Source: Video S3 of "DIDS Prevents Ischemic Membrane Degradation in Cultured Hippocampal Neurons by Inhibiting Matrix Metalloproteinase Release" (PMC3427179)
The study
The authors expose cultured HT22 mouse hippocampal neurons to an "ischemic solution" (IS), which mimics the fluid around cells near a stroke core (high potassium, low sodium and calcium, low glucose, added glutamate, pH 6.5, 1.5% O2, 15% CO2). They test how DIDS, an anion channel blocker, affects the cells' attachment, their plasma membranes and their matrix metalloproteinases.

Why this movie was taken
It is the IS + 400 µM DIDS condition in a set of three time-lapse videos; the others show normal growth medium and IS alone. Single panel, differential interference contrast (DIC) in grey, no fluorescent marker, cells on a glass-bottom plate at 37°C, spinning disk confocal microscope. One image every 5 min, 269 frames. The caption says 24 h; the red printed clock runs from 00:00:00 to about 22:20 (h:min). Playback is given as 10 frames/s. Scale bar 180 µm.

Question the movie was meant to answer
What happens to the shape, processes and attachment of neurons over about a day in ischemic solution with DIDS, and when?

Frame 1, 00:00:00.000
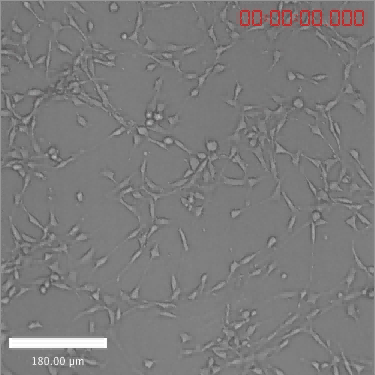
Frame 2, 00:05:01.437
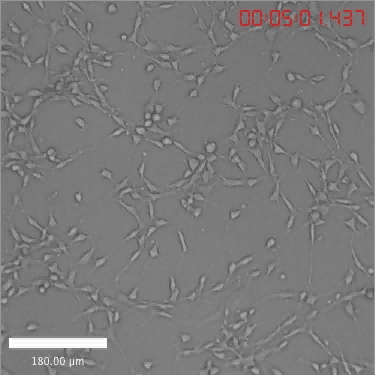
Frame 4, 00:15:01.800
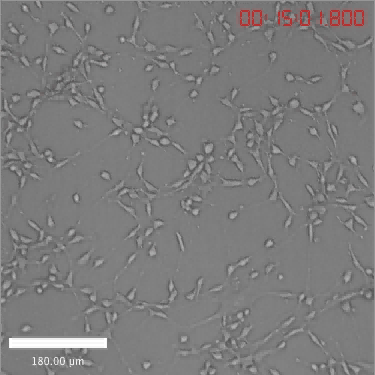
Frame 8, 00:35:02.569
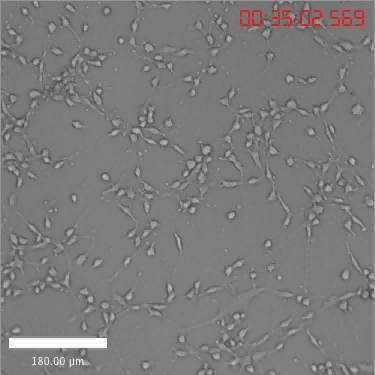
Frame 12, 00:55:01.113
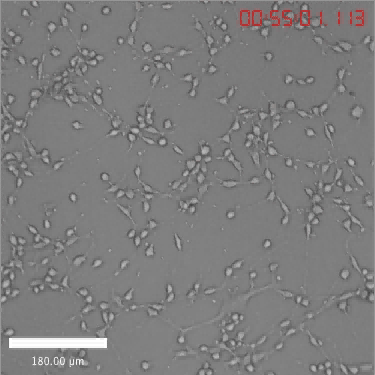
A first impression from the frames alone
Field-wide process retraction already under way at five minutes. Seen: many thin processes shorten between the first two frames, cord gaps open by 00:15, and bodies hardly move. Earlier notes: in the companion movie of ischemic solution alone, most cells are still spindle-shaped at 01:45. Known: DIDS blocks chloride channels and bicarbonate transport and its isothiocyanate groups react with amines. Inference: DIDS itself, or DIDS with this solution, triggers contraction or tip release too fast for protease digestion or glutathione loss. Exposure before clock zero is unknown, so true onset may be earlier.

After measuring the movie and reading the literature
DIDS-treated ischemic cells round within the first hour
In one movie, cells in ischemic solution plus DIDS round up steadily and by 35 minutes differ clearly from the one control movie of ischemic solution alone and the one of normal medium, but the claimed five-minute retraction cannot be told apart from the controls, and the paper already reports retraction within two hours.

The claim that failed comes first. A five-minute retraction caused by DIDS should exceed what the controls do in five minutes. It does not measurably. At 5, 10 and 15 min the change in cell elongation is not separable from either control at any of three segmentation settings, and in two of them normal medium fell as much or more at 5 min. Process tips show no net retraction between frames 1 and 2, and even by 35 min the tip signal is no larger than in medium. A half-pixel shortening found with a fixed brightness cut-off disappears when the cut-off follows the rising contrast. The only early hint is that elongation fell in all four quadrants at 5 min.

What is real is slower but still fast. By 35 min, elongation is down 21 to 26% in ischemic solution with DIDS, unchanged or up in ischemic solution alone, and down about 7% in medium; the difference from both controls is clear at 3 of 3 settings. Of 144 matched cell bodies, 88% shortened. The decay fits one time constant of 48 min. Bodies move little, and thin strands stay where processes were. Ischemic solution alone also shortens cells, later: from about 35 min its paired shortening per interval is at least as large as that with DIDS, and elongation is down 16 to 20% at 105 min.

So the movie supports faster rounding when DIDS is present, in one movie against one movie of each control. It does not test DIDS without ischemic solution, a target, contraction against tip release, or the exclusion of proteases. The moment of addition is unknown. A handling transient is a live rival for the first minutes: all movies settle with drift, and medium cells pull in too.

The paper states that DIDS-treated cells rounded and retracted processes within 2 h and shows it in Fig 1B. Figs 2, 3, 4 and 7 give no shape time course and no DIDS-alone shape. Related rounding after adhesion loss and 15-min neurite retraction through RhoA/ROCK are known with other triggers. What remains new is only a sharper time course from a single movie. Searches found no minute-scale DIDS report, within open titles and abstracts.

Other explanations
1. Medium change, handling or thermal settling explains the first 5-15 min. For: medium AR falls 1-10% in that time, medium tips shorten -0.58 px (CI -1.20 to 0.02) and -0.50 (CI -1.01 to -0.01) in its first two intervals, single cells visibly pull in, all movies drift. Against: IS alone shows no AR fall then; medium recovers by 105 min (-1.6 to +2.0%) while IS+DIDS reaches -33 to -40%. 0.5 for the first minutes, 0.05 for the whole.
2. Contrast or focus change mimics retraction. For: the 5-min paired effect disappears with contrast-scaled thresholds. Against: 35-min change holds in 3 of 3 settings and is plain by eye. 0.4 for the 5-min number, 0.02 for the whole.
3. Ischemic solution alone is the cause. For: IS alone shortens too after about 35 min and AR is down 16-20% at 105 min. Against: no fall at 35 min. As sole cause of the speed 0.07; as necessary partner undecided.
4. Culture difference (density, health, starting shape, earlier exposure). For: one movie each, main starts 3-9% less elongated than the controls at the first setting. Against: Fig 1B 2 h stills agree. 0.1.
5. Protease digestion. Against: IS without DIDS is slower; the paper reports less extracellular MMP with DIDS. Not measured at these times. 0.05.
6. Osmotic volume change: not measured; 0.1 as contributor.

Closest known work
Nearest: PMC3427179 (source, opened): same cells, drug, rounding and retraction within 2 h; left as new is only the time course (tau 48 min, separable from both controls by 35 min) in one movie. PMC10165398 (passages opened): HeLa rounding after partial adhesion loss, actomyosin/ROCK, retraction fibres, pERM at 4 min of Accutase; similar shape path, different trigger. PMC5641356 (passages opened): S1P neurite and growth-cone retraction within 15 min, RhoA/ROCK; similar speed, different trigger. PMC3520810 (passages opened): same IS in neuron and astrocyte lines, hours, no DIDS shape kinetics found. PMC2887440 and PMC4020800 (abstract openings only): TRPM7 rounding; propofol neurite retraction. PMC2782475 could not be opened. Nine searches returned no minute-scale DIDS rounding paper; they cover open titles and abstracts only.

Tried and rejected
Frame differences: confounded by drift; frame-to-frame correlation is lowest or near lowest at the start in all three movies. Ridge skeleton length rises while cells round because contrast rises, so it runs against retraction and cannot serve as process length. Texture area: 0.476 to 0.456 by frame 8 in IS+DIDS, but it also falls in medium (0.547 to 0.514), so not specific. Exponential fits to the medium movie do not constrain anything. Long-gap cell pairing in controls keeps few cells (15-55 at 35 min) and favours static ones. Tip test: about 50 tips in the main movie, cannot exclude a few tenths of a pixel at 5 min, and its 35-min signal is no larger than medium. Bootstrap intervals in a check treat objects as independent and describe one movie each, not replicates.

